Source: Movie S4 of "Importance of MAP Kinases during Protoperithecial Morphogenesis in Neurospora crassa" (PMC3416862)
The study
The authors compare wild type with gene-deletion mutants of all nine MAP kinases, which form three cascades, and examine fruitbody development and cell fusion between vegetative hyphae by light and electron microscopy.

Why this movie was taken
It is part of checking how vegetative hyphae behave in mutants of the osmoregulatory (OS) cascade. The strain is Δos-2 FGSC11436, an older deposited strain in which the gene for the MAP kinase OS-2 is replaced by a hygromycin-resistance cassette; newer OS mutant strains were filmed separately. It is a single-panel, greyscale transmitted-light time course that looks like differential interference contrast (DIC), the method described in the paper. No fluorescent marker is visible; contrast comes from the cells themselves. There are 14 frames, about 13 distinct. No clock or scale bar is printed, and the frame interval, magnification and growth medium are not stated for this movie.

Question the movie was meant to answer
How do hyphae of this strain behave when they come close to or touch one another?

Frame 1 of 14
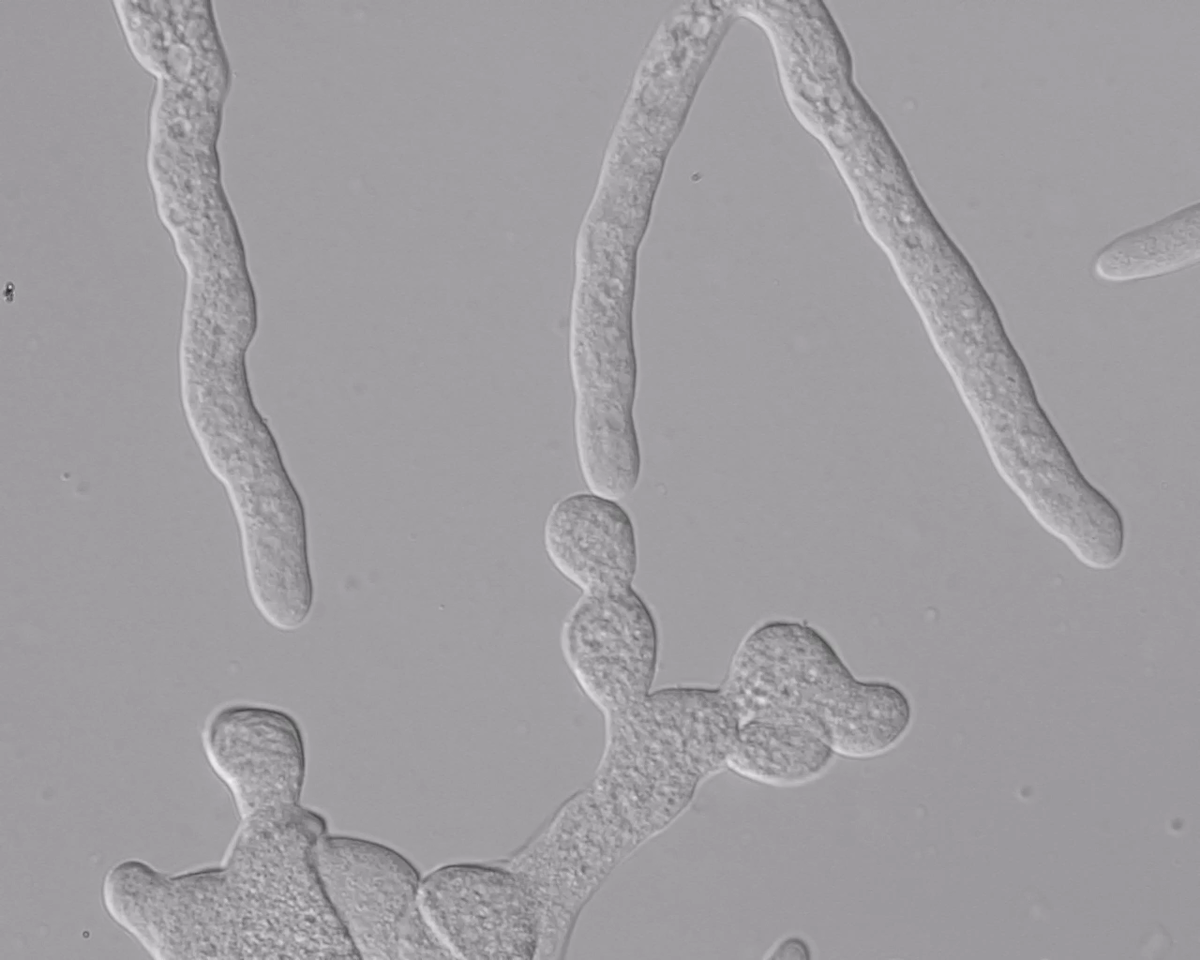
Vegetative hyphae of *Neurospora* are walled, multinucleate tubes that extend at their tips, where secretory vesicles deliver membrane and wall material while turgor stretches the apex. In wild type, tips can avoid one another at the colony edge, while in the interior specialised branches attract each other, stop at contact, dissolve the walls between them and join their cytoplasm. Other work links fusion signalling mainly to the MAK-2 and MAK-1 pathways. OS-2 is the Hog1-type kinase that adjusts glycerol, and so turgor, under osmotic stress. The movie asks whether hyphae without OS-2 avoid, ignore or fuse with one another, or fail at contact.

At the start, two kinds of hypha face each other. Slender hyphae with smooth, rounded apices and granular, vacuole-bearing cytoplasm behind them approach a swollen, lobed hyphal system, whose bulbous, constricted branches suggest poorly focused tip growth, perhaps from altered turgor or wall control. The middle hypha's tip already touches, or almost touches, a terminal bulb; both outlines remain distinct, so no open pore is evident. The left-hand tip is still separated from another bulb by medium. All the visible cells look intact, and one frame cannot show whether any tip is extending or being attracted.

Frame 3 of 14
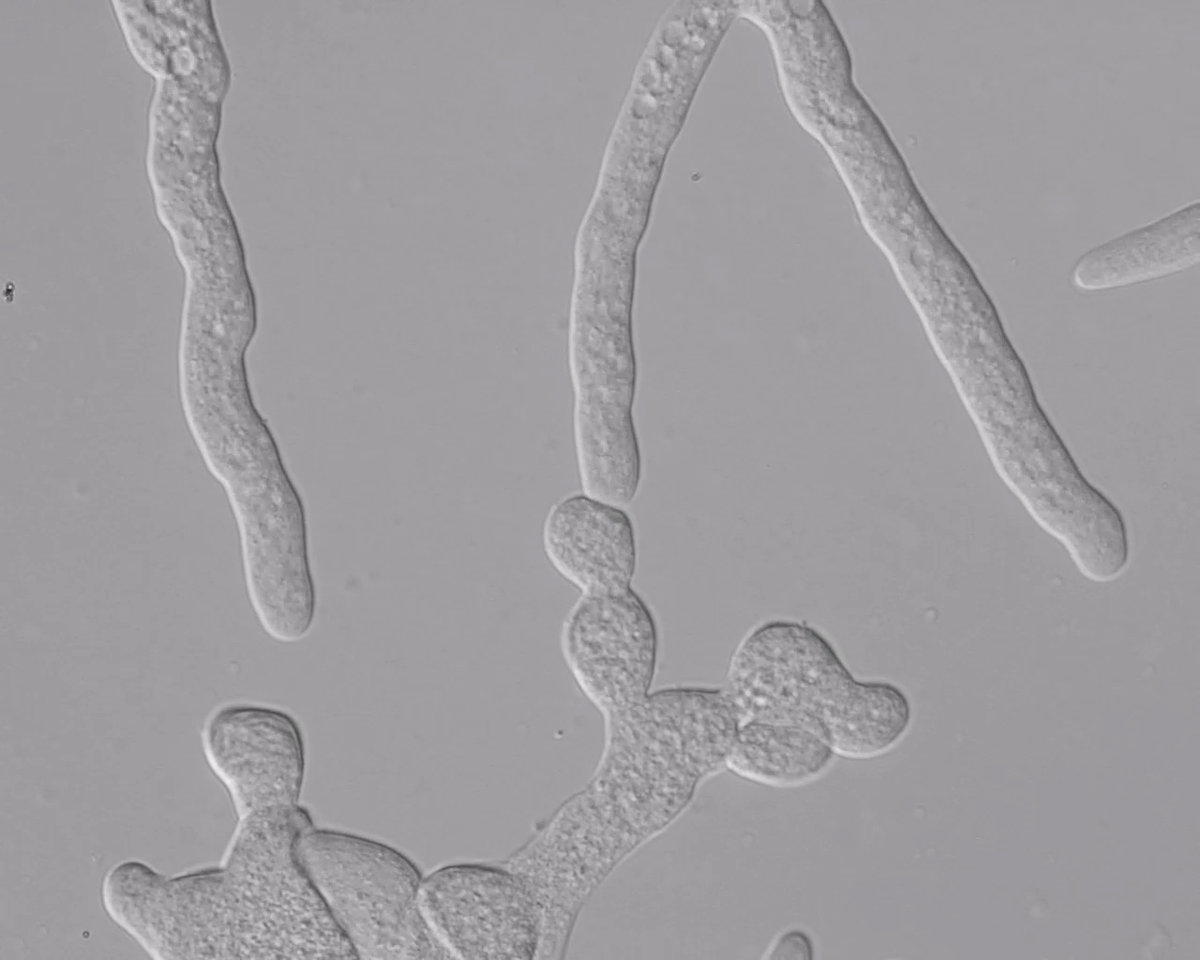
Several hyphae are extending at their tips, so vesicle delivery and turgor still drive polar growth without OS-2. The left-hand apex, the free right-hand sister branch and the hypha entering from the right edge have all lengthened, the last one about twice as far as the others, while their older walls stay in place. The left-hand tip narrows its gap to the bulb below without clearly turning toward or away from it.

The middle tip has advanced less than half as far as its free sister and now presses on the terminal bulb, whose rounded top has become flattened and sloping beneath it. Contact is therefore firm, and the bulb's wall yields to the push. Simple mechanical resistance could explain the slowdown; contact-induced arrest before fusion is another possibility, but the boundary between the two cells persists and no pore is visible. Rounder, more distinct vacuoles near the branch point may reflect organelle movement or a slight focus change.

The bulbs themselves do not extend, but the swollen system is not idle. Beside the stalk that carries the left bulb, a smooth-textured lobe pushes its shoulder toward the stalk's neck about as far as the free sister's tip advances, and the boundary between lobe and granular stalk moves back with it.

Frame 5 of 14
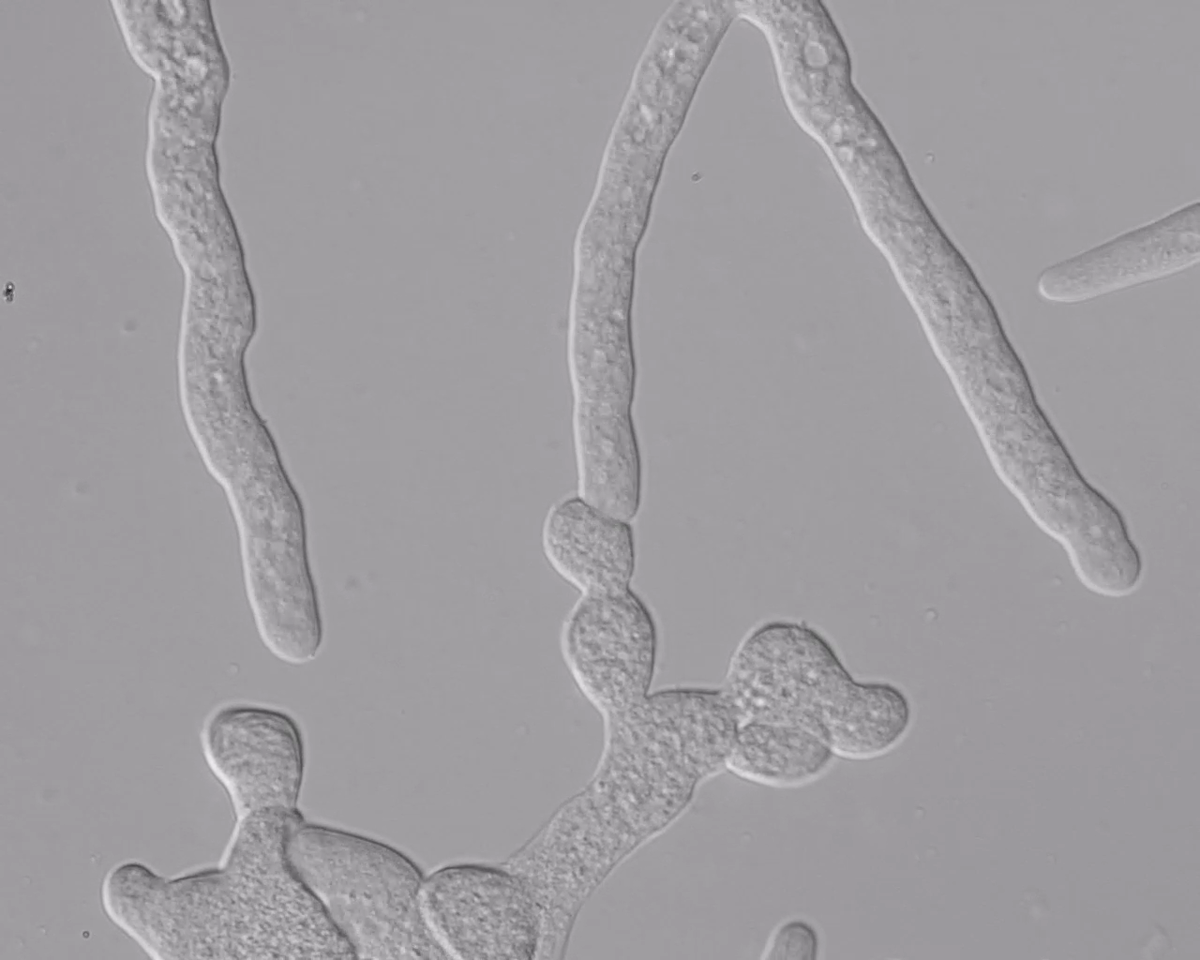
The middle hypha keeps growing after contact, which weakens the earlier idea of contact-induced arrest. Its apex advances about four-fifths as far as its free sister's, sliding along the bulb's shoulder on the side nearer that sister and pressing a deeper dent into it. This suggests that turgor is still driving the tip and the bulb's wall is yielding to it. The boundary between the two cells stays sharp and their cytoplasm does not visibly mix, so pushing past without recognition now looks likelier than early fusion, although a small pore would be hard to see.

The left-hand tip also extends, on a line slightly to one side of the bulb below it, and the bulb sends out no branch to meet it, so neither shows homing. The hypha entering from the right again grows fastest. In both arms of the fork, vacuoles shift away from the branch point toward the tips, consistent with cytoplasm flowing forward to fill the lengthening tubes; this favours organelle movement over the focus change considered earlier.

In the swollen system the smooth lobe keeps advancing along the left stalk. It squeezes a small side knob on the stalk's neck and bends the boundary further into the granular compartment, so swollen walls yield here too, to a neighbour in their own system.

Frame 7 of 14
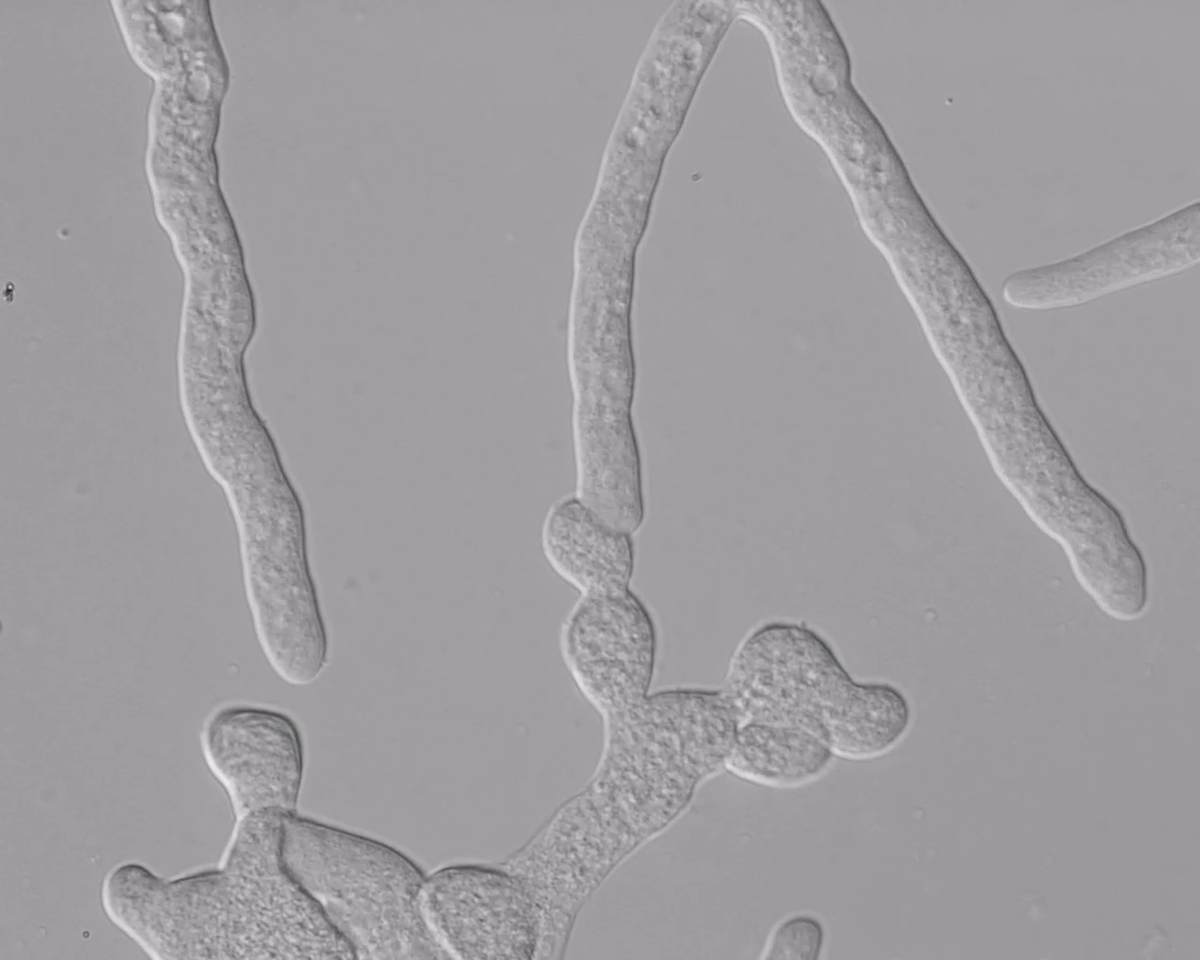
The hypha entering from the right is about to meet its neighbour's flank, and neither cell shows an avoidance response. Its tip is still the fastest of the four main ones and has closed most of the gap to the free sister branch, leaving a thin strip of medium. Its last stretch bends slightly, but not toward the nearest wall, so this is weak evidence for homing. The sister forms no bump or side branch opposite it, as a responding fusion partner often would in wild type, and simply keeps extending at its own apex.

The middle tip pushes further down the bulb's shoulder behind a persistent boundary, but gains only about half as much as its sister. It is therefore slowed rather than arrested, probably by mechanical resistance. The left tip keeps advancing toward the near shoulder of its bulb, which remains passive. Vacuoles in both arms of the fork shift tipward, further supporting forward cytoplasmic flow that fills the growing tubes.

The smooth lobe of the swollen system now reaches the neck of the left stalk, where the side knob is almost completely squashed, and the boundary between lobe and granular stalk has bent into a distinct corner.

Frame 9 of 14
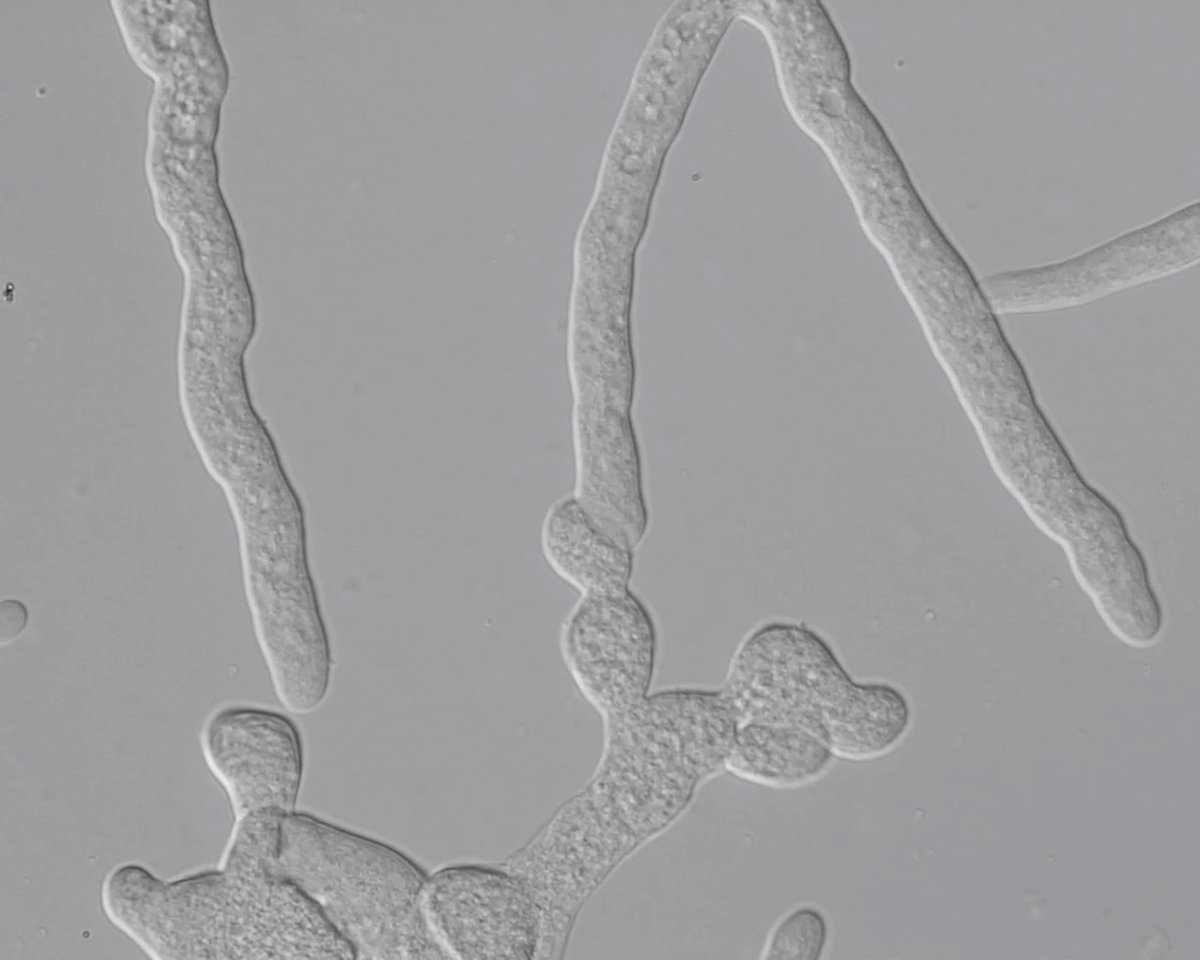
The hypha from the right has now met the free sister branch's flank, with no swerve before contact and no bump or side branch from the sister. Its apex was still rounded as it first reached the wall one frame ago; now that rounded front is no longer visible: it may be pressed flat against the wall or have started to slide above or below it. The sister's outline still crosses the junction, though paler than on either side, as expected when another cell rather than medium lies against it. This shows contact but not fusion. The sister's own tip keeps growing, so touch on its side does not halt its apex.

The left tip extends about as far as the sister's and all but reaches the bulb's near shoulder. It holds its offset course and the bulb does not respond, so a glancing encounter looks likelier than homing. The middle tip still creeps along its dented bulb behind a persistent boundary, at roughly half the free tips' pace, as expected if the obstacle resists turgor-driven growth. Vacuoles in the left and forked hyphae drift tipward again, and a new hypha enters from the left.

Within the swollen system, the boundary between the smooth lobe and the granular stalk breaks at its corner and bulges faintly into the stalk, the first sign that something is pushing through or across it there.

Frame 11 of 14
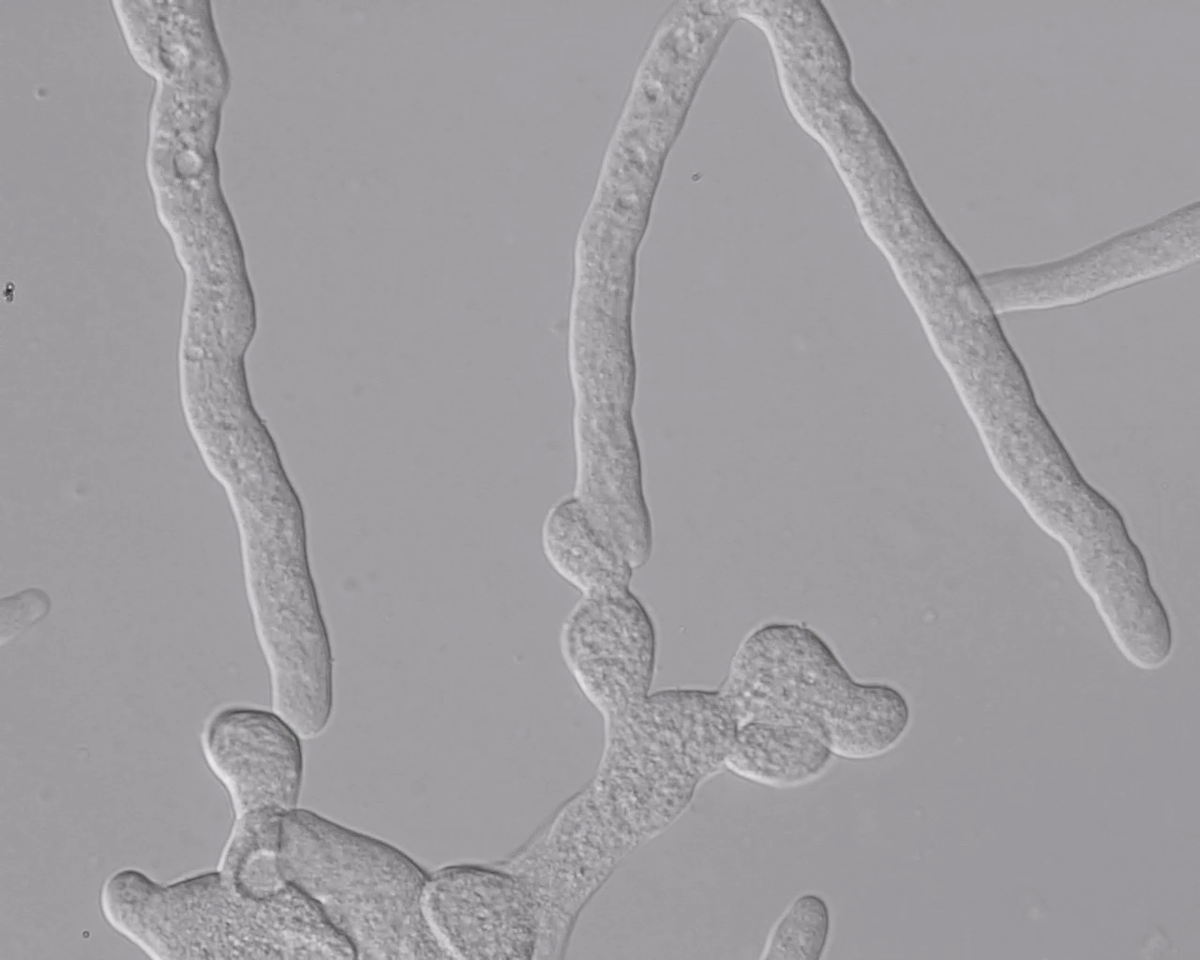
The left tip has now reached its bulb and passes along the near shoulder, with its rounded apex below the bulb's top edge. The shoulder is already slightly flattened beneath it, while the rest of the bulb keeps its outline, so this wall too yields on contact. The tip gains at least as much as the free sister's, without turning or stopping, and the bulb sends out no branch. This supports a glancing push over fusion-directed growth.

The middle tip nearly matches its sister over this interval, partly because she gains less than before, as its apex comes past the bulb's shoulder. That is compatible with the obstacle having slowed it, but one interval does not prove it. Their boundary is fainter but traceable, probably because the cells overlap in depth; no pore is evident.

The hypha from the right, fastest before contact, shows no tip beyond the sister's far side. At its earlier pace it would need about four intervals to cross her width and only three have passed since touch, so it may still be hidden above or below her; arrest and fusion remain possible.

A rounded, smooth body appears at the broken corner between the smooth lobe and the granular stalk and swells into the stalk. Because it starts on that boundary and looks like the lobe inside, an outgrowth of the lobe into or over the stalk is likely; a vacuole or a boundary bulging under pressure could look similar.

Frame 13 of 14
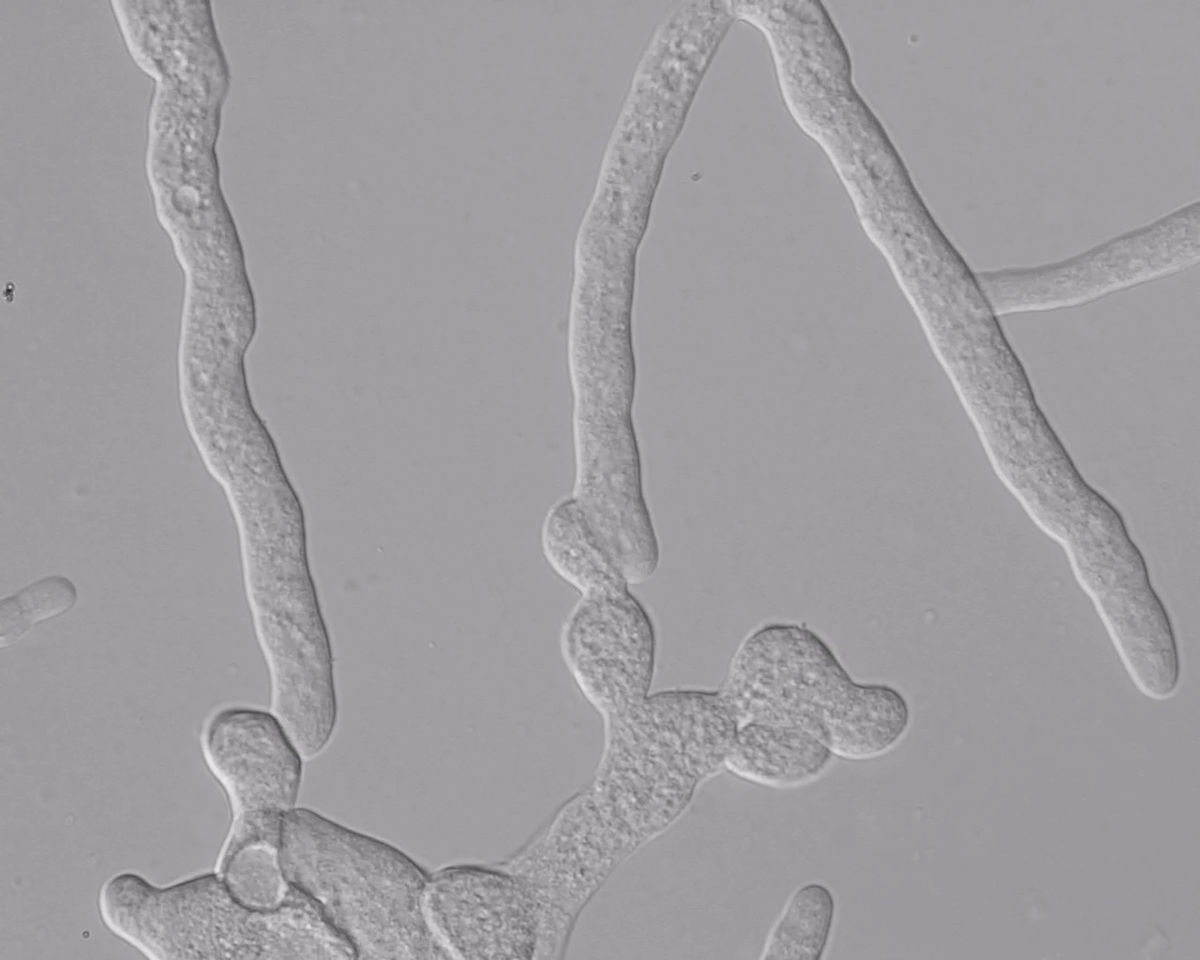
The left hypha deepens the dent in its bulb, as the middle hypha did in the other one. Its tip keeps advancing, but at only about 70% of the free sister's pace, whereas it kept up with her before contact, and the bulb's shoulder has become a straight slope along the tip's flank. Turgor probably drives the tip, the softer bulb wall gives way, and the push costs the tip some speed. The bulb still sends out no branch, and the boundary between the cells stays clear.

The middle tip again gains only about half as much as its sister, although its apex now lies in open medium beside the bulb's neck and only its flank still presses on the bulb. Drag along that flank may slow it, or this branch may simply grow more slowly; it was at the bulb from the start, so it has no free-growth baseline. Its boundary cuts deeply across the narrowed bulb and remains traceable, which argues against wide cytoplasmic opening.

The hypha from the right still shows no tip beyond the sister's far side, five intervals after touching her. At its earlier pace it should just have emerged, so slowing or arrest is now likelier, but hidden overlap and fusion remain possible.

The rounded body stays joined to the lobe's boundary and enlarges until it is about a hypha's width across and almost spans the stalk, making a focus change unlikely. Its smooth interior fits an outgrowth of the lobe growing into or over the stalk, but a vacuole is not excluded.

